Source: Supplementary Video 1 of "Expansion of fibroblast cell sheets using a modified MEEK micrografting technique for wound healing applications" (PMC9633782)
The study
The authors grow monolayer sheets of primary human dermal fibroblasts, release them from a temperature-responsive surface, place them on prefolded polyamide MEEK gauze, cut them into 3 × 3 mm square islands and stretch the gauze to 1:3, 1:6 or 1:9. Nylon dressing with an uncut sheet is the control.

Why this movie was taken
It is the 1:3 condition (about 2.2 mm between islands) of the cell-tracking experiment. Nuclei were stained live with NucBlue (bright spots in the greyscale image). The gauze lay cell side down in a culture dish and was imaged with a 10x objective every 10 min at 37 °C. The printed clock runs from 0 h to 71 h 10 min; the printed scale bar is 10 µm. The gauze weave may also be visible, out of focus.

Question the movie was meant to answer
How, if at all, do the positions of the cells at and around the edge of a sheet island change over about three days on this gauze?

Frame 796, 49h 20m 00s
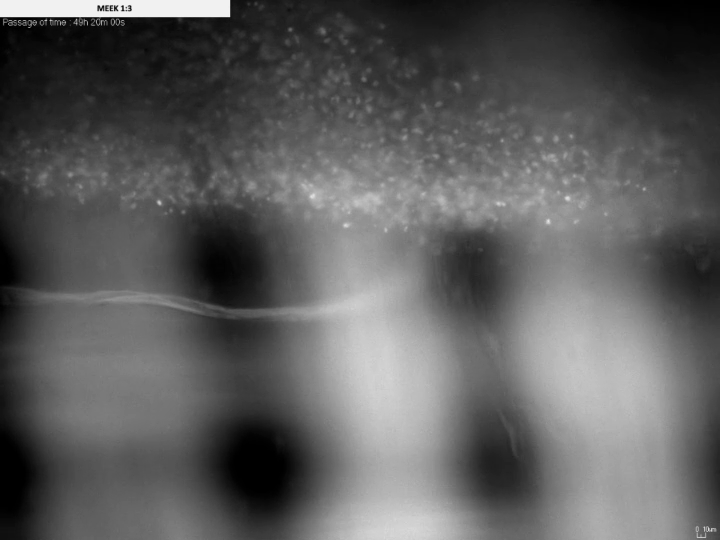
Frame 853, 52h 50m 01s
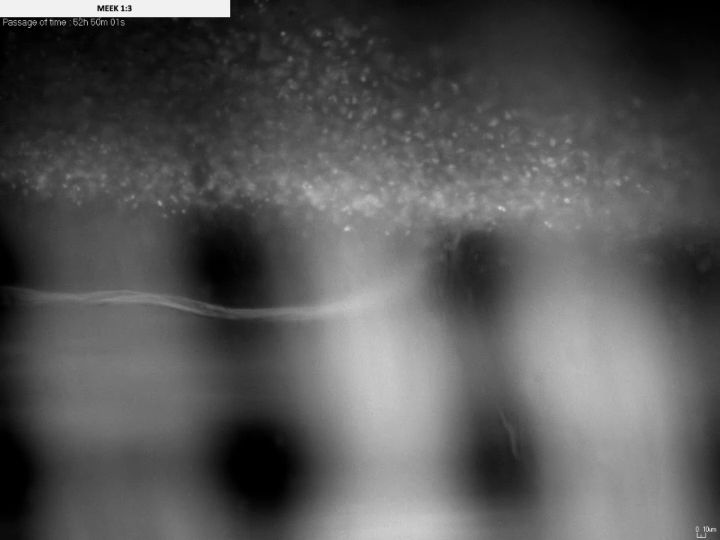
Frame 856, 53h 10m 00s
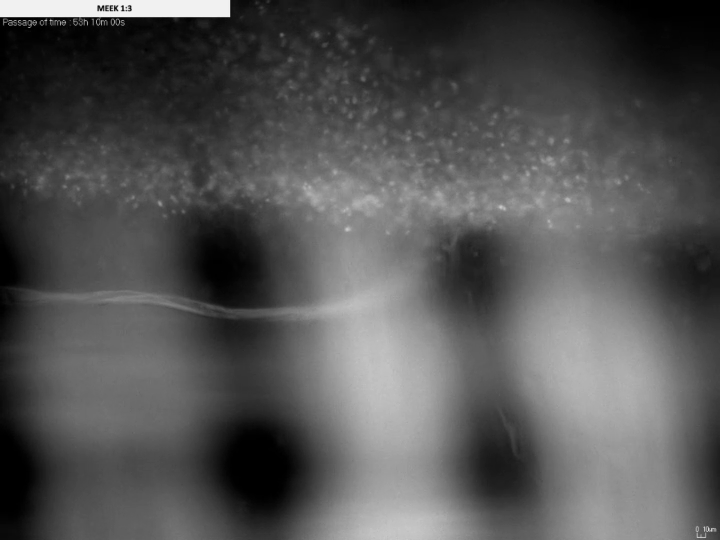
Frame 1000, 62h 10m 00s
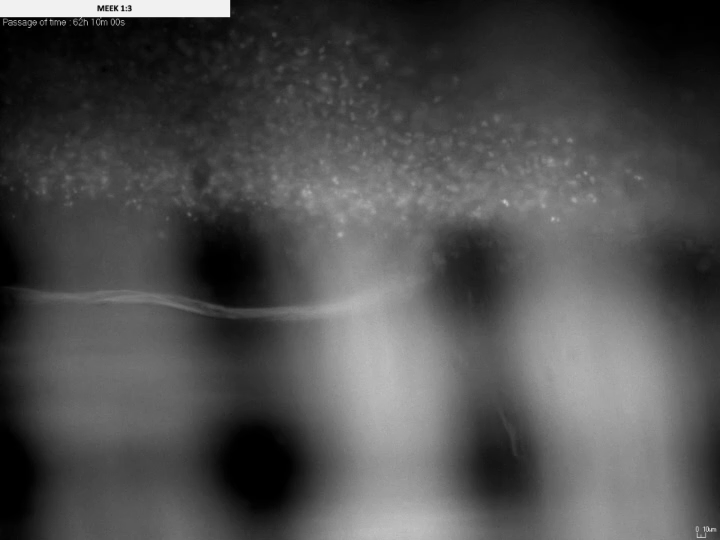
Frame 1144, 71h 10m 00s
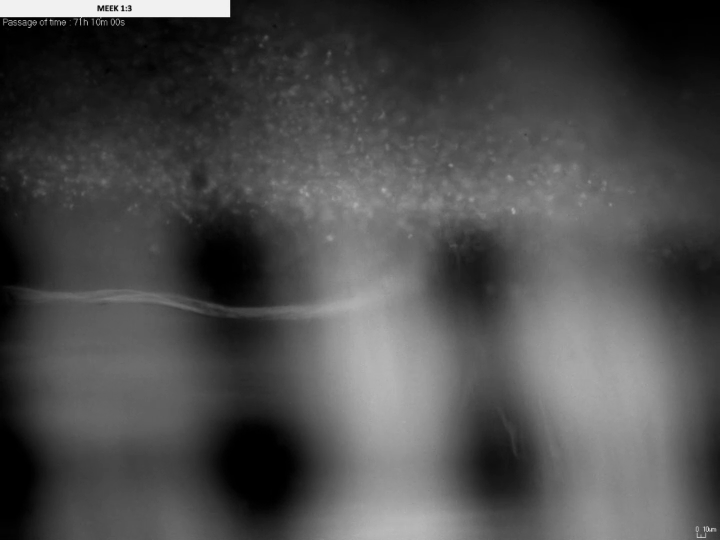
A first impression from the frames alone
Follower reversal, loss of the projection and edge recoil cluster within about three hours. Seen: by the notes' timings, the follower stops advancing near 56 h and drifts back toward the island. The branched projection vanishes by about 57 h 45 min, and neighbouring edge nuclei move inward by over half a nuclear width by 59 h, while the gauze fibre stays put. The notes treat the follower's reversal separately from the edge recoil. Inference: the timing suggests a mechanical link, perhaps a thin process or matrix strand joining edge and emigrant, whose loss released both. This would mean outward pull from emigrants helped hold the relaxed edge. A common disturbance or chance would also fit, and no continuous tether is visible.

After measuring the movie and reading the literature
Fibroblast sheet springs back as projection breaks
In one event in one movie, a projection at the edge of a fibroblast sheet came apart and the sheet behind it moved back about 10 micrometres over about an hour and a half, while a distant cell that also turned back had begun to do so before the break.

This rests on one event, and its cause is untested: nothing in the movie measures force or shows membrane or actin.

What is seen is that the dermal fibroblast sheet moves back as its projection comes apart. Through 57h20 a bright projection reaches from the island margin along a gauze opening. Ten minutes later its island-side shaft has gone and the remaining bright part lies farther out; by 57h50 only diffuse spots remain, farther still. In the same interval nuclei beside it begin to move inward at about 2 px per image, slowing over about 1.5 h to a total of about 9 px, close to 10 um. The movement reaches more than 100 px into the sheet and is near zero at the left edge. Gauze fibre and the static leader streak stay put, which excludes drift.

Two ends parting from each other at once suggest that a tensioned attachment failed (about 70%), perhaps simply an emigrating cell losing its rear attachment. The region had moved outward hours before and did so again afterwards, though it was nearly still from 841 to 901. Evidence against a clean trigger: the patch made a 1-px inward excursion by frame 917 and recovered before the break, and ten-minute sampling cannot say whether break or contraction came first. The projection's outward move is partly blurred.

The one follower does not fit the proposed shared release. It turns at about 56h30-56h40, has returned about 15 px by 57h20, and shows no jump at the break. It also moves toward the island, where a released puller should move away. Against full separation, its fast step falls within half an hour of the break and it moves inward again at 937-949, during the end of the recoil. A link is left at about 15%. It later goes out and back again.

Rarity is supported only in a narrow sense. Inward movement of many neighbouring sheet cells occurs in 1 of 51 windows here (19 grid cells), and the strongest windows in the three other movies have at most 2. Direction-blind displacements as large or larger occur in this and other movies, and the absence elsewhere is weak because axes were set by eye and projection breaks were not searched for.

The source paper's tracking figures, all opened, the supplement text and the text passages read do not mention it. Sheet retraction after contacts are cut is known from epithelia by abstract; none of those papers was opened. What is left as new is one spontaneous, timed example in a fibroblast sheet on graft gauze.

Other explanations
1) The same tether also held the follower: about 15%. For: turnaround within an hour of the break, a fast inward step at 57h00-57h20, and further inward movement at 937-949 while the sheet was still recoiling. Against: 1 of 1 follower turns at about 56h30-56h40, before the break, shows no jump at 57h20-57h30, and goes toward the island although a released puller should move away; it goes out and back again later.
2) Sheet contraction or local peeling from the gauze came first and broke the projection: about 20%. For: deep, wide recoil and the small inward movement by 917. Against: abrupt step in the same interval as the break, largest beside the projection.
3) Stage drift or whole-field focus change: under 2%. Local focus change may alter how the projection looks.
4) Chance coincidence: about 5%; the recoil is the strongest inward window of 51 in this movie.

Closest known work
The only paper opened is the source, PMC9633782; what it leaves as new is the timed recoil with the projection break. The nearest literature was not opened (the attempt on PMC3167843 met the call limit), so novelty rests on abstracts. PMC3167843 (abstract): epithelial sheet retracts when cell-cell contacts are cleaved, evidence of tension; differs by enzymatic cut and epithelium. PMC6110746 (abstract): followers pull on future leaders over a force-transmission length; differs in cell type and no spontaneous break. PMC8918985 (abstract): non-sticky cells bridge leaders and far-away followers in keratocyte sheets. PMC10366990 (abstract): laser-cut recoil read as tension in Drosophila.

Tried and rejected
Shared release of edge and follower. Drift and whole-field focus jump. Strand change near frame 713: no matching recoil; sheet moved slightly outward. Results against uniqueness: the direction-blind scan ranks two windows of this movie above the event (7.8 px at frame 1061, outward; 7.1 px at frame 301, sideways) and finds displacements of 11.1 px (1:6), 6.0 (1:9) and 8.1 (nylon), so only the inward, multi-cell count sets it apart. A 1:9 movement at frame 261 was viewed; no projection break seen at that contrast. Some phase-correlation blocks jumped irregularly (edge 500-620) and were not used. First scan gave no output. Not run: independent follower tracking by hand, search for other projection breaks, scan of the first hours.

